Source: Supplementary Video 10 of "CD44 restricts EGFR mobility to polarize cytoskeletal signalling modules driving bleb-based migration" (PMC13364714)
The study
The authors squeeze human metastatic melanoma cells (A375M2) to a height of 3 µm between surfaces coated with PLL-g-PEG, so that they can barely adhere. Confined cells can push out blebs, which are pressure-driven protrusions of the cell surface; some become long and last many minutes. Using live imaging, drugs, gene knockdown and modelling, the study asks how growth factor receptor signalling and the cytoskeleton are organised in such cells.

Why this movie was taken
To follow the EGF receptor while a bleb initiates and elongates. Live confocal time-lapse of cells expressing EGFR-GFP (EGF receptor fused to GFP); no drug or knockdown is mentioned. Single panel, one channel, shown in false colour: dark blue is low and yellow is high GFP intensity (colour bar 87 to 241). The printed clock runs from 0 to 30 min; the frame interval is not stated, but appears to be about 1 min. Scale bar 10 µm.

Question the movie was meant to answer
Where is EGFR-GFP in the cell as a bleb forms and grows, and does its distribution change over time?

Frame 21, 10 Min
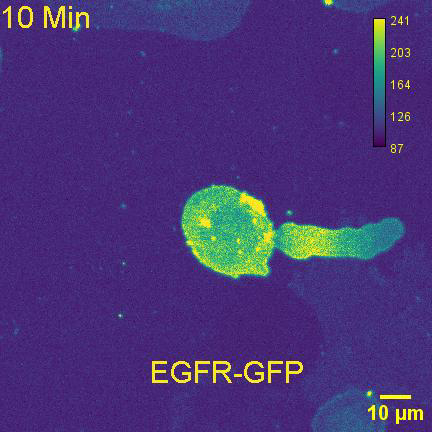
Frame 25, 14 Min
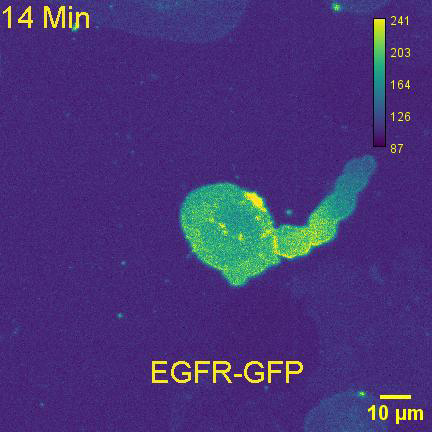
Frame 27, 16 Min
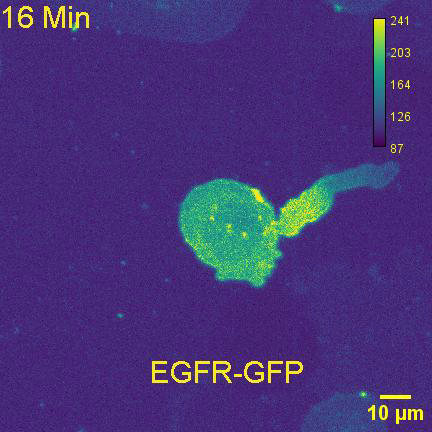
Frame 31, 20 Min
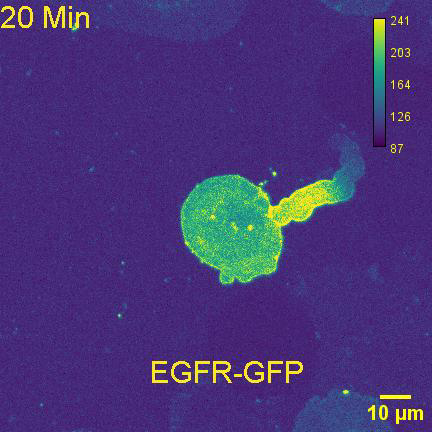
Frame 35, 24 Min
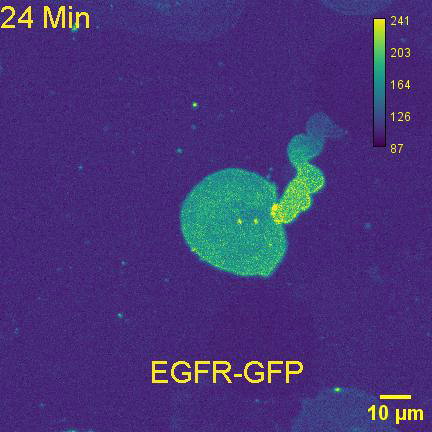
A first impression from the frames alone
The EGFR-GFP boundary stays in place while the bleb wall moves through it, and the tip is emptied below its starting level. Seen: bends in the wall move toward the body, yet the half-maximum of EGFR-GFP stays about 20-24 µm from the neck. The tip, moderately bright at 4 min, fades almost to background by 19-21 min while the base brightens. Inference: receptor is not glued to the moving wall. Tip membrane is probably replaced by receptor-poor membrane while EGFR is held in a basal zone, so the base may act as a sieve that passes lipid but retains receptor. The study reports basal restriction through CD44; a fixed boundary position through wall turnover and a progressively emptied tip are the added features. What sets the 20 µm length is unexplained.

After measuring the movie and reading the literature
Receptor drains from a bleb's tip
In one squeezed melanoma cell, the EGF receptor at first spread along a whole new bleb, then faded about four-fold at the tip relative to the cell body while staying bright in a basal zone whose edge sat about 22 µm from the neck.

Two tests that the claim needs could not be run: a lipid marker imaged with EGFR in the same bleb, and faster imaging of the wall. The test that could be run on wall movement was mixed. So the cause stays open, and the claim is limited to one EGFR bleb.

A bleb is a pressure-driven bulge of the cell surface. Here one grows to about 42 µm within four minutes. At 3-5 min EGF receptor reaches its tip at 0.73-0.78 of body brightness. By 19-23 min the tip is near 0.2. Area does not grow after 3 min, and the body fades 1.9 % per minute against 9 % at the tip, so stretching or bleaching alone does not explain the loss. A thinning tip may add to it. The basal rise is smaller in raw terms (83 to about 100-112) than as a ratio (0.83 to 1.31).

The edge needs a careful statement. Its midpoint averages 21.6 ± 1.5 µm from the neck over 10-24 min, or 21.8 ± 1.6 µm without frames whose tip is hidden. The half-maximum, which the first reader used, moves from 32 to about 24 µm before settling near 15 min.

Rearward movement of bends is present after 14 min but not before, and late steps lie at constrictions. Video 8 gives better evidence: in 1 of 1 control bleb the EGFR midpoint stays near 13.7 µm for 114 s while actin there flows to the neck at 5-6 µm/min, although the step fades meanwhile.

CD44 in 1 of 1 bleb (Video 13) repeats the tip fading, 362 to 71 with a body that does not fade. It does not repeat the fixed edge, which moves from 12 to 7.5 µm, nor early filling, as its tip was already at 0.37 of body.

The sieve idea is the paper's own conclusion. What differs is the order of events: the text says EGFR never advanced toward the tip, but its heat map peaks mid-bleb at 2 min and then shifts rearward. Fig. 3a, with EGFR in a dynamic bleb, was not opened.

How receptor leaves the tip is undecided. CD44 moving basally with its bleb total nearly conserved at 4-9 min favours drag. EGFR lost from the tip mostly not reappearing at the base favours removal or return to the body, yet the paper places endocytosis in the body. Jasplakinolide tested formed blebs only.

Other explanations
A) Rearward drag by cortical flow during formation, 35 %. For: the half-maximum moves rearward before 15 min; in CD44 at 4-9 min the bleb total falls 5 % while the distal part loses 3.9e4 and the base gains 2.9e4. Against: jasplakinolide leaves the EGFR gradient intact (added to formed blebs); little lost EGFR reappears at the base. Untested: drug before initiation.
b) Diffusion in the tip with capture at the base, 15 %. For: faster FRAP at tip. Against: with D of 0.05 µm²/s assumed (paper about 0.02) my estimate is about 44 min to empty 18 µm; seen 11-13 min. A larger true D would rescue it.
c) Dilution by added membrane alone, 5 %: area does not grow after 3 min.
d) Bleaching, focus or a thinner tip as main cause, 5 %. The tip narrows and may leave the slice, so some loss may be optical. Against: body fades only 1.9 %/min, and CD44 body brightness rises while its tip falls. No volume marker tests this.
e) Edge set by lobes and constrictions, 10 %: fits 23-26 min, not the smooth tube at 7-10 min.
f) Bends are sideways swings: not excluded, especially before 14 min.

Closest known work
Nearest paper opened, and the only one: PMC13364714, the source. Same: basal EGFR and CD44 retention, lipid flowing faster than EGFR, restricted mobility at the base, gradient unaffected by jasplakinolide. Left as new: in 1 EGFR bleb, early filling of the tip followed by its fading, and the edge position over 10-24 min.
Abstracts only, not opened: PMC7548125 (CD44-spectrin picket fence in endothelium; same kind of barrier, no bleb); PMC3894945 (computed membrane flow past anchored proteins; no receptor data); PMC10238861 (PAR proteins carried by cortical flow in worm zygotes; relevant to rival a); PMC8253594 and PMC4328143 (leader-bleb and stable-bleb migration). Four searches returned no abstract on receptor emptying from a bleb tip; this is a limited search.

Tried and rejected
A universal 20 µm length: rejected; edge near 14 µm in Video 8 control, about 12 falling to 7.5 µm in Video 13.
Half-maximum fixed from 10 min: rejected; fixed only from about 15 min.
Tip loss equals base gain: rejected for EGFR within display limits; nearer to true for CD44 at 4-9 min, but the CD44 bleb total then falls to 1.32e5 by 12 min as the bleb shrinks.
Bend speed from frame-to-frame correlation: unreliable.
EGFR texture flow in Video 8: no usable correlation (about 0.05), while actin gave 0.16-0.44 by the same method.
Early segmentations leaked into the body and were redone.

